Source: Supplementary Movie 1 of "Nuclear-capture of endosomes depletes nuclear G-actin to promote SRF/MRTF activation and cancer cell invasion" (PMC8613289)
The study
The authors work with cultured human H1299 cancer cells and ask how hepatocyte growth factor (HGF), which activates the receptor MET, affects the membrane trafficking of another surface receptor, EphA2, and whether this bears on gene expression and cell movement.

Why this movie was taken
To follow EphA2 together with Rab17, a small GTPase tested as a possible trafficking regulator, in a living cell. The cells express EphA2-GFP and Rab17-mCherry, were challenged with HGF and were filmed by confocal time-lapse. The same field is shown twice: left, EphA2-GFP (green); right, Rab17-mCherry (red). Blue in both is labelled DAPI and marks the nucleus. The authors add arrows in the movie to point out vesicles. The methods give 1 min intervals for 40 min, with first images taken before HGF, for this type of experiment; the file has only 20 frames and no clock is visible in the first and last frames, so the exact timing and the moment of HGF addition are unsure. No scale bar is visible in those frames.

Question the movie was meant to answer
Where are EphA2 and Rab17 in the cell during HGF treatment, do structures carrying them move, and do the two signals behave alike or differently?

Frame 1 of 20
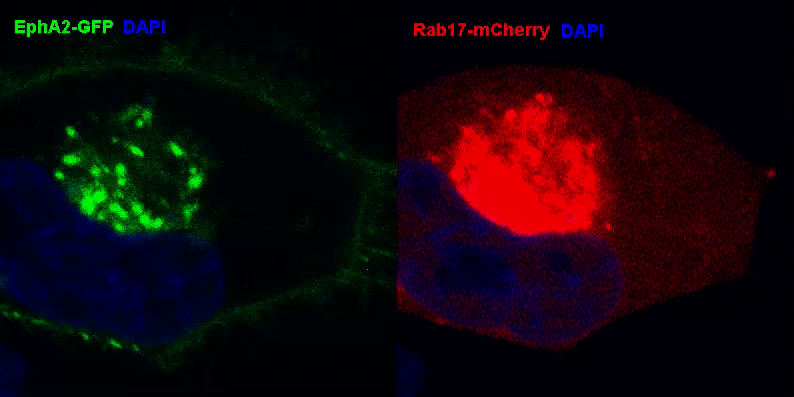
EphA2 is a receptor tyrosine kinase that normally reaches the cell surface and is internalised; in Cos-7 cells it then either cycles through the pericentriolar recycling endosome or, once ligand clusters it, goes to late endosomes and lysosomes (PMC4560775). Rab GTPases direct such routes by binding membranes and recruiting motors and tethers. Rab17 is linked to recycling endosomes and transcytosis in polarised epithelia, but was placed on perinuclear late endosomes in a breast cancer line (PMC5339883). HGF activates MET, and the experiment asks whether that signal reroutes EphA2 and whether Rab17 travels with it.

In this H1299 cell, EphA2 occupies a thin, weak pool along the cell margin and its fine protrusions, a row of brighter streaks at the margin beneath the nucleus, perhaps adhesion or contact sites, and a still brighter set of puncta packed into the hollow of the indented nucleus. That hollow is where the centrosome, Golgi and endosomes usually gather, so the puncta are probably endosomes or Golgi-derived carriers, though no organelle marker confirms this. Rab17 fills the same region as a dense, lobed mass, with a dim cytoplasmic haze that probably includes soluble Rab17. At the margin it is mostly weak, apart from one sharp spot at the distal tip that carries no matching EphA2.

The two proteins therefore share a neighbourhood, but Rab17's saturated signal cannot show whether they share individual vesicles. Overexpression may enlarge this compartment, and the unknown time of HGF addition means this may not be the unstimulated state.

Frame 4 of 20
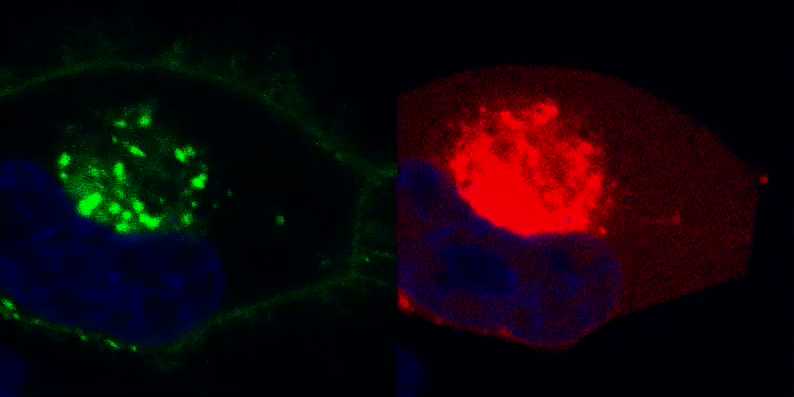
EphA2 and Rab17 now appear together on a membrane well outside the crowded perinuclear compartment, and that membrane moves. A faint blur in both channels near the site in the opening frame sharpens into a lone EphA2 punctum by the second, so the carrier probably came into the focal plane rather than forming there. It then takes one clear step, partly inward, and nearly stops. A Rab17 spot lies close to it in the second frame, is stronger in the third and fourth, and follows the same step, so this is probably a single carrier bearing both proteins. A faint Rab17 streak on its perinuclear side hints at a tubule or track. One short step cannot separate an incoming endosome from a recycling carrier that has paused.

Both proteins also brighten in a patch at the cell margin on the far side of the nucleus, by delivery, internalisation or ruffling. The Rab17 spot on the distal tip persists without EphA2, so Rab17 at the surface need not accompany EphA2.

Most perinuclear EphA2 puncta hold their positions, although two large neighbours close up into one body, by fusion or overlap. A few small EphA2 puncta now lie just outside the compartment. The pool seems largely retained, with a mobile minority. The unknown time of HGF addition prevents attributing these changes to MET.

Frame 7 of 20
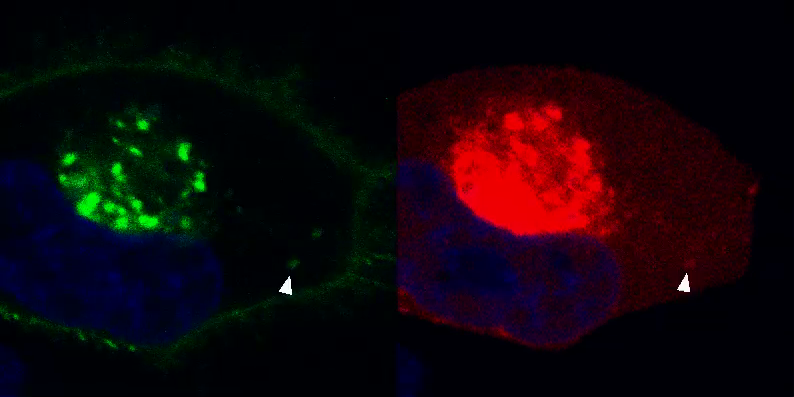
EphA2 and Rab17 again appear to travel together, this time plainly inward from the periphery. A weak EphA2 punctum close to the margin moves a short distance toward the cell interior in each successive frame. In the last two frames a faint Rab17 spot, marked by the authors, matches its position and step; earlier the same punctum had no Rab17 above the cytoplasmic haze. Shared movement is better evidence for one carrier than a single overlap, although the Rab17 signal is weak. The direction fits an endosome carrying internalised EphA2, probably drawn along microtubules by dynein, but its birth at the membrane was not seen.

The earlier lone carrier vanished after frame 4, by moving away or leaving the focal plane. Another EphA2 punctum has sharpened nearer the margin, where a faint blur lay in the previous two frames, so it probably rose into focus while moving inward. Its Rab17 signal is barely above the haze, so co-carriage is uncertain for this one.

The marginal patch beyond the nucleus has dimmed in both channels, so its earlier brightening was transient rather than progressive enrichment. The perinuclear pool largely holds its place.

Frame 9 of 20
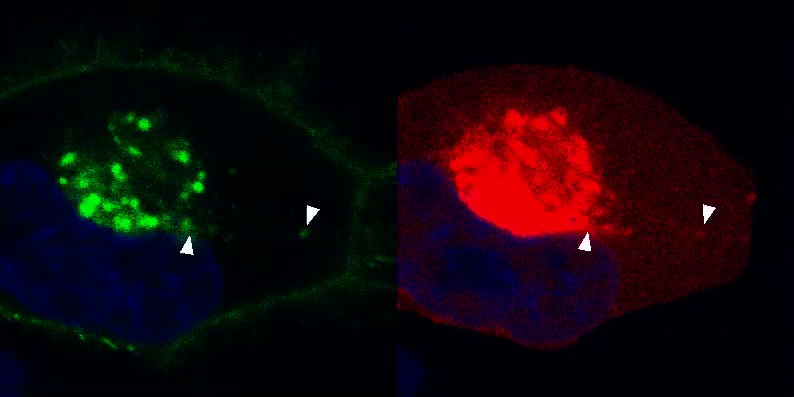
The edge of the perinuclear compartment now looks like a meeting point for carriers. The inward-moving punctum was gone from its place one frame later, when a small cluster of distinct Rab17 spots with faint EphA2 appeared just outside the compartment. By the current frame, that cluster has given way to a short Rab17 streak joined to the main mass. The arrows suggest the same vesicle ran inward and docked or fused. However, the jump far exceeds its earlier steps, and EphA2 already occupied the marked endpoint, so a tubule or carriers emerging from the compartment remain possible.

The other peripheral EphA2 punctum stepped inward once, then paused. It now has a Rab17 partner, weak but at least as clear as that of the first marked carrier and present in both frames, so it too probably carries both proteins.

Rab17 was strong relative to EphA2 in the cluster beside the compartment, whereas EphA2 dominates on the peripheral punctum. Carriers may therefore gain Rab17 or shed EphA2 as they approach, or these may be different membrane populations. Most perinuclear EphA2 stays put.

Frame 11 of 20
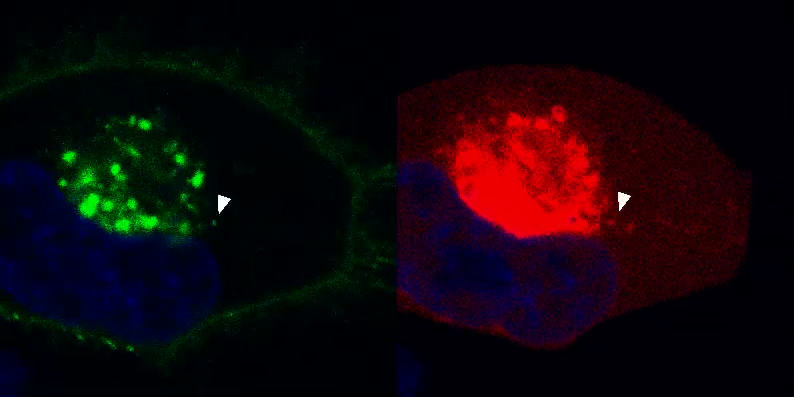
The peripheral EphA2 carrier seems to repeat the earlier pattern of short inward steps, then a sudden approach to the perinuclear compartment. It first takes another step inward while its EphA2 dims by more than half; its weak Rab17 spot falls less and remains nearby. One frame later it is gone, and a small EphA2 punctum with a matching Rab17 spot lies just outside the compartment. A processive dynein run along microtubules could easily cover that distance between frames, whereas the short steps suggest tethering or pausing. The run itself went unrecorded, so the dimming carrier may instead have left focus while another appeared.

The Rab17 streak that seemed joined to the main mass has resolved into separate spots, which weakens docking or fusion as its explanation. An outer Rab17 spot was already present at this border a frame before the EphA2 punctum, so Rab17 membranes probably wait here, perhaps explaining why Rab17 looks stronger near the compartment.

On the distal margin, the Rab17 spot present since the start disappears between the last two frames, having never shown an EphA2 partner.

At the compartment's edge, two neighbouring EphA2 puncta have drawn into one elongated body, through clustering, fusion or overlap. The rest of the pool largely holds its place.

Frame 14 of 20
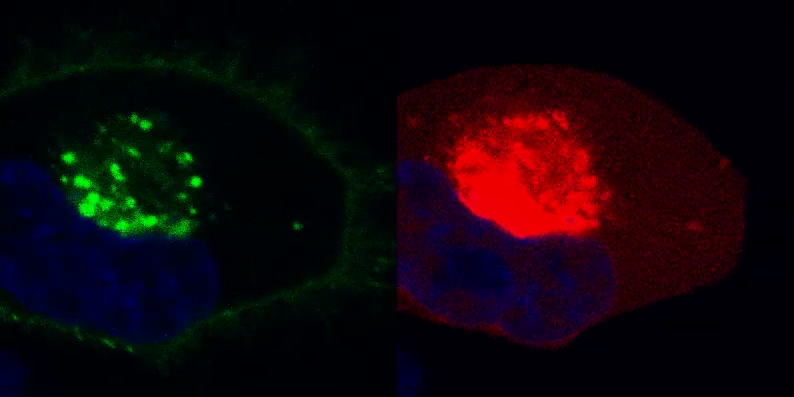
Another carrier bearing both EphA2 and Rab17 has appeared near the cell margin. EphA2 shows first as a faint punctum, then brightens and steps slightly inward, with a distinct Rab17 spot at the matching position. Recurrence in this region suggests repeated entry from the surface, probably by endocytosis, although budding was not seen and brightening could reflect movement into focus. Because Rab17 is already clear this far out, my earlier idea that carriers gain it only near the compartment looks weaker.

The previously marked carrier edges inward beside the Rab17 mass, then becomes indistinguishable among faint EphA2 puncta at the border. Capture is plausible, but fusion is unproven. One of these faint puncta may be moving outward, so traffic there need not be one-way.

The elongated EphA2 body separates again, its upper part joining a neighbour, which favours reversible contact or fusion with fission. A new marginal Rab17 spot lacks an obvious EphA2 punctum, so the proteins do not always coincide.

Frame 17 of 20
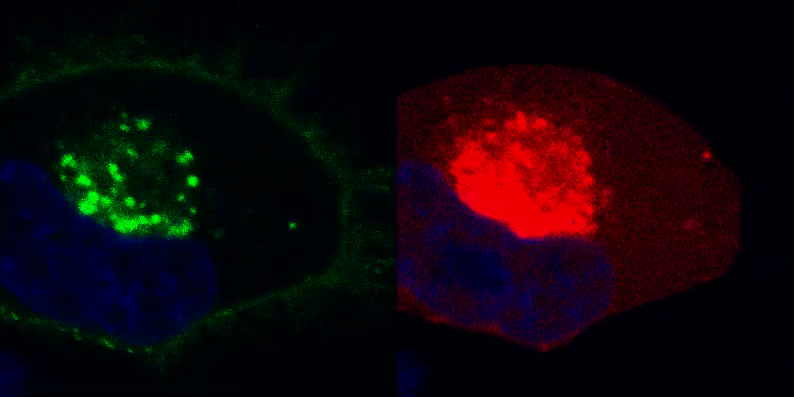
The newest carrier shuttles to and fro near the margin instead of running inward like the two marked ones. EphA2 steps inward, back outward and inward again, each time farther than the cell edge or the perinuclear pool shifts, so these are its own movements; yet its net inward gain is no greater than the slow retreat of the edge. A Rab17 signal stays with it, at times drawn into a short streak, which supports one membrane carrying both proteins. Opposing motors or a slack tether, perhaps in cortical actin, could hold it this way.

The two proteins also share a carrier at the surface. A bright Rab17 spot appears at the margin beneath the nucleus and runs along the edge, and an EphA2 punctum appears with it and follows the same path. This carrier moves parallel to the margin rather than toward the nucleus. The marginal Rab17 spot noted earlier behaves differently: it sharpens and shifts a short way along the edge without an EphA2 partner, so Rab17 probably also marks other membranes, perhaps small ruffles.

Most faint EphA2 puncta outside the perinuclear compartment fade, through capture, dispersal or focus loss. Within its looser outer part, where Rab17 is less saturated, two Rab17 knobs coincide with EphA2 puncta, suggesting some sharing inside the pool; a neighbouring Rab17-only fragment disperses.

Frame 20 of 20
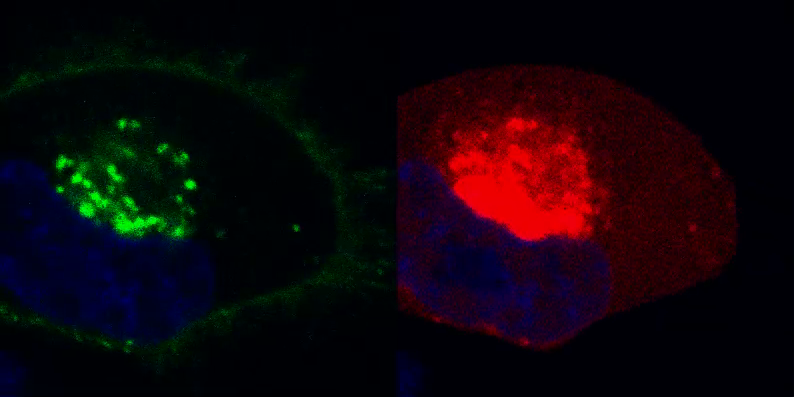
The carrier near the margin keeps shuttling: EphA2 drifts slightly inward over two frames, then steps back outward in the current one, and the Rab17 spot makes the same moves. The cell edge does not move outward, so whole-cell shift cannot explain this. Switching between dynein and kinesin is plausible, as is a slack tether. A faint second punctum appears briefly on its inner side with its own faint Rab17 spot, so a fragment or a passing shared vesicle is possible.

The carrier on the margin beneath the nucleus also remains paired. EphA2 and Rab17 continue together along the edge for two more frames, past one of the fixed EphA2 streaks, then step back together in the current frame. Two carriers in different places therefore reverse with both proteins aboard, which strengthens the case for shared membranes.

At the outer border of the perinuclear compartment, two EphA2 puncta and the matching two Rab17 knobs draw together in parallel, suggesting shared membranes there too. Nearby, a cleft opens in the dense Rab17 mass while most EphA2 puncta stay, so Rab17 membranes probably rearrange partly independently. The EphA2-free Rab17 spot on the distal margin dims.

Paired movement is clear, but neither HGF dependence nor Rab17 control is shown.

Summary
EphA2 cycles between the cell surface and endosomes, and Rab GTPases help direct that traffic. No clock is shown: 20 frames would span about 19 min at 1 min intervals, or about 38 min at 2 min.

Throughout, EphA2 occupied a weak surface pool, brighter streaks at the margin beneath the nucleus, and many bright perinuclear puncta, and Rab17 filled the same perinuclear region. Most of this pool stayed in place, although its puncta regrouped and its outer part drew closer to the nucleus.

A mobile minority worked the space between margin and compartment. A lone carrier with both proteins came into view in frames 2–4. By frame 7 (6 or 12 min) a second was drifting inward, and it was lost near the compartment by frame 9. A third seemed to follow by frame 11 (10 or 20 min). A fourth, clear by frame 14 (13 or 26 min), shuttled to and fro until frame 20 without net progress. From frame 15 another ran along the margin beneath the nucleus, then stepped back in frame 20. Motor-driven runs interrupted by pauses would explain this, but the fast runs inward, budding and fusion were never captured.

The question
The movie answers partly. EphA2 and Rab17 both concentrate beside the nucleus in all frames, and both appear at the surface, where EphA2 is the more evident. Small structures carrying both do move. The best evidence is the fourth carrier (frames 14–20) and the one at the margin (frames 15–20), whose signals stay paired through travel and reversal. Leakage between channels is an unlikely cause, because bright EphA2 streaks show no Rab17 and bright Rab17 spots show no EphA2. Inward arrival of the two marked carriers fits the arrows but rests on unrecorded jumps.

The proteins also differ. Rab17 forms a denser mass with a cytoplasmic haze, and spots on the distal margin (frames 1–10, and another from frame 14) lack EphA2. Rab17 saturation hides vesicle-level overlap in the main pool. With one overexpressing cell, no known HGF time and no Rab17 perturbation, the movie shows neither HGF dependence nor Rab17 control. EphA2 also clusters beside the nucleus in the paper's movies without Rab17-mCherry, so added Rab17 is not needed to place it there.

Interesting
1. The distal cell margin retracts steadily between frames 1 and 20, and the cell body in view loses about 5% of its area, while EphA2 persists on a fringe and fibres outside it. A companion movie with Lifeact shows an actin-rich fringe in the same place in another cell, so ruffles or retraction fibres are more likely than a neighbour's protrusions. The retraction is clear; its link to HGF is unknown. Membrane and actin markers, with and without a MET inhibitor, would test it.

2. The fourth carrier keeps almost the same net position from frames 14 to 20, despite its shuttling, while the margin retreats toward it. This weakens my suggestion of cortical tethering and favours an internal anchor, perhaps a microtubule or ER contact, or balanced motors. I am moderately sure. Faster imaging with labelled microtubules and ER, plus nocodazole, would help.

3. The perinuclear compartment becomes more compact: its bright Rab17 area falls steadily, by about 17% between frames 2 and 20, as its outer border moves toward the nucleus. The cytoplasmic Rab17 haze keeps its brightness, so bleaching is an unlikely cause. Endosomes may be clustering at the centrosome, or the compartment may tilt out of focus, so confidence in the cause is low. Z-stacks with centrosome and Golgi markers, and dynein inhibition, would distinguish these.

